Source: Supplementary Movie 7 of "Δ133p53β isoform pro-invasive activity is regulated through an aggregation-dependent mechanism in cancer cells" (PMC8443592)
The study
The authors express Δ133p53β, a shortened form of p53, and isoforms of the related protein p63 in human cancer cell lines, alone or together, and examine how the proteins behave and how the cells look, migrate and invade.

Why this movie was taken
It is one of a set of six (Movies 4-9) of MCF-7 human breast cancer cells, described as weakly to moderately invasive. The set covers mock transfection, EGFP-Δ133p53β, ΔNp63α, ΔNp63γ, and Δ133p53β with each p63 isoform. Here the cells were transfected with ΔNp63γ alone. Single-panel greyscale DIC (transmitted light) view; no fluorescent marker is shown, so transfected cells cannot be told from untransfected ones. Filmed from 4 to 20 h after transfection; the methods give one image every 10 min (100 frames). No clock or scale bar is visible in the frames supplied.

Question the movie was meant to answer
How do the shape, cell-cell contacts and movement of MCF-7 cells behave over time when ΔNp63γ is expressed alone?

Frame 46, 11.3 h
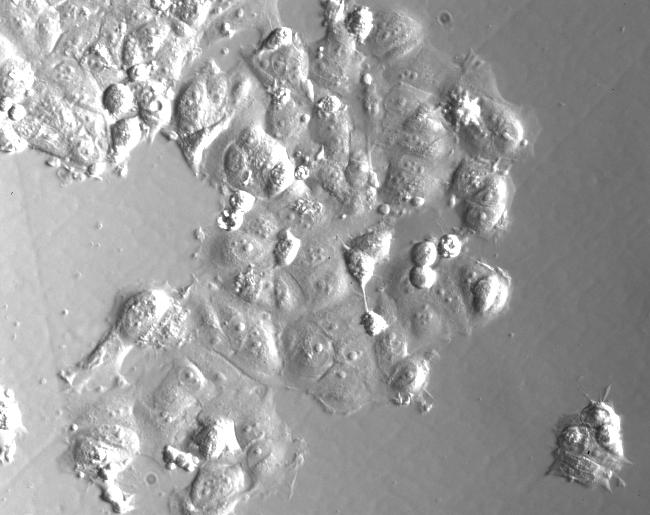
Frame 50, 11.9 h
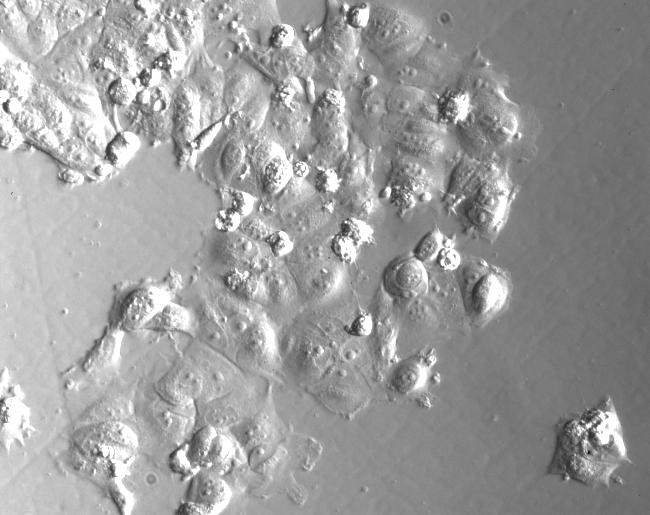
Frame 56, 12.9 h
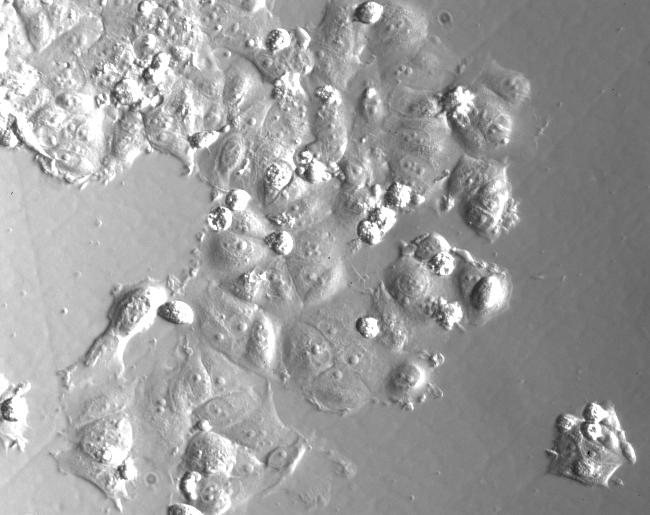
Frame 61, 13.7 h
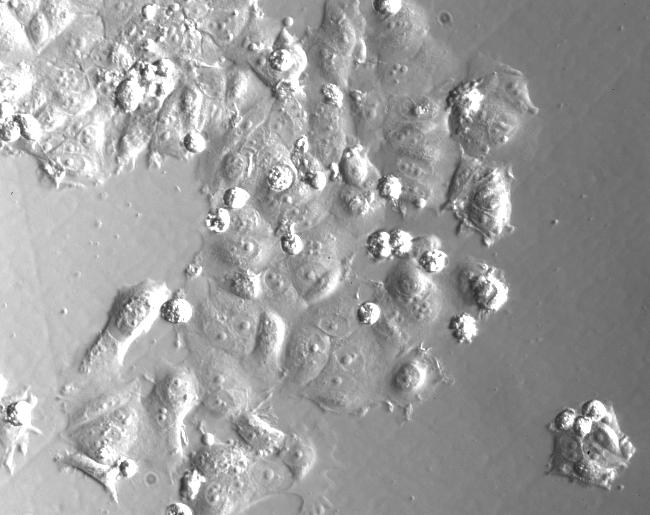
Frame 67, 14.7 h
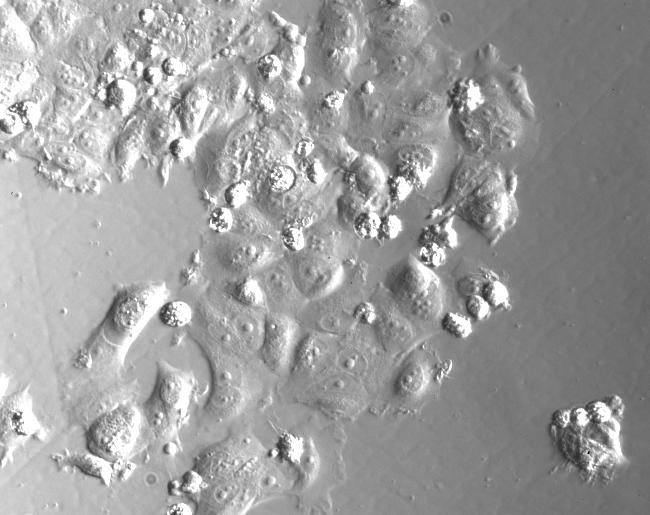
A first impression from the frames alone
A granular ball seems to sit in a cavity inside a living, spread cell for about three hours, and the host then collapses. Frames: between 11.3 and 11.8 h a granular ball appears within the outline of the domed cell. The host flattens around it. From about 13.5 to 14.8 h the ball has a smooth dark crescent round it, as if held in a vacuole. From 15.3 h the host shrinks into a rough wedge around the ball. Note 10 says only 'on or within'. Established: MCF-7 cells are known to perform entosis, and epithelial cells can engulf dying neighbours. Inference: this could be a cell-in-cell structure or an engulfed dying cell, followed by host failure. A ball pressed into the dorsal surface of the host would look similar in DIC.

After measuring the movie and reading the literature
A cell apparently enclosed by its neighbour
In one event in a film of breast cancer cells, a cell appears to spread over a smaller neighbour, a granular ball then sits there in a snug round pocket for about three hours, and the ball shows at the edge when the covering cell shrinks back; such cell-in-cell events are already known in this cell line.

What could not be tested comes first: this is a single DIC plane, with no membrane, nuclear or death marker. Closed internalisation, inner-cell death, entosis as mechanism, and any effect of the ball on its host are all undecided. Everything below rests on one event.

The first reader's granular ball, smooth rim and later host shrinkage are all there. Following every frame adds a probable entry step. Between 8.0 and 9.0 h a separate, smaller domed cell lies beside the large one. From 9.0 to 9.7 h the large cell's edge extends over it until they share one outline. A granular ball is present at that site by about 11.4 h; that it is the covered neighbour is inferred. The dome had also split from a neighbouring part at 6.4 h, so the 'host' may be more than one cell.

The ball hardly moves, but exposed balls nearby are nearly as still, so this proves nothing. The rim is better evidence. In averages locked to the ball it is a thin, nearly complete ring, with a rebound of 72 grey levels. Nine exposed balls give 0-16; four of those nine may be blurred by poor tracking, leaving 0 of 5 well-registered controls with a comparable rim. A single-frame rim score failed as a detector, passing 231 of 545 spots. The ring suggests a pocket wall, but a deep open cup would look the same.

From about 14.7 to 15.6 h the host becomes granular and contracts, and the ring disappears. Later a similar ball lies apart from it, although tracking failed at frame 85. The host persists as a compact body: contraction is seen, death is not. The nucleus that seemed pushed aside may belong to another cell.

A body in a smooth cavity is clear in 2 of 5 other movies, ΔNp63α and Δ133p53β plus ΔNp63γ, and likely in a third. The mock movie has an uncertain candidate. The whole sequence was followed only once. No p63 effect can be claimed.

Neither the source-paper passages read, Fig. 5, nor the supplement passages report this. Entosis in attached MCF7 cultures, including covering by the outer cell, shrinkage and exit in 4 of 13 cases, is published, and a review gives similar fates. What is left is one case with quick condensation and exposure by host contraction: a new example of a known kind. A membrane marker with z-stacks, and blind counts across conditions, would settle it.

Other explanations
1. Deep open cup instead of a closed vacuole (30%). For: exposed on contraction, no z data. Against: nearly complete ring; this does not exclude it.
2. Ball in a shallow dent or simply on top (17%). For: exposed balls are nearly as still. Against: the rim is absent in 5 of 5 well-registered exposed balls, and the neighbour seems covered first.
3. Ball is material of the host, or of one member of a multi-cell dome (11%). For: dome and a neighbouring part were joined at frames 13-15 and separated at frame 16; internal boundaries are unclear. Against: a distinct neighbour at the site in frames 26-32.
4. Artefact of focus or drift (2%). Against: the ring lasts about 15 frames and stays locked to the ball after registration.
Mechanism rival, if enclosed: uptake or overrunning rather than entosis. For: it is the large cell's edge that moves and the neighbour turns granular early. Against: the neighbour still looked domed and spread at frames 28-31. No death marker, so untested.

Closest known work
Nearest, opened at passages: PMC5624876, time-lapse of entosis in attached MCF7 monolayers. It reports a rate of 1.5-2%, crater formation, a flattened outer-cell protrusion covering the invader, inner-cell shrinkage, degradation in 9 of 13 and exit in 4 of 13. Same: cell line, attached culture, covering, cavity, shrinkage, exit as a possible end. What is left: one event in which the body looks condensed about 2 h after covering (their stages last about 1, 7, 3, 3 and >24 h) and becomes exposed as the host contracts. I did not find host contraction in the passages I read, which is not proof that it is unreported.
PMC10907354, opened at passages: review; MCF7 inner-cell fates at 20 h 63% death, 22.2% exit, 14.8% unchanged; host division often disrupted.
Not opened, abstract only: PMC5505699 (mitotic entosis in attached epithelial cells) and PMC3409234 (C/EBPbeta LIP-expressing cells engulf neighbours).
One search joining ΔNp63 and entosis returned no paper on that pair; this movie does not show such a link either.

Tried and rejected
Automatic crescent score as detector: failed, 231 of 545 detections passed. Immobility as proof of enclosure: failed, exposed balls are nearly as still. Crescent-shaped host nucleus as a sign of entosis: not upheld, the nucleus may belong to another cell. Four of nine averaged controls have large tracked ranges and count less. Tracking beyond frame 84 failed. Comparing rates between conditions: rejected, one field each and a by-eye search. The first script failed on an import.

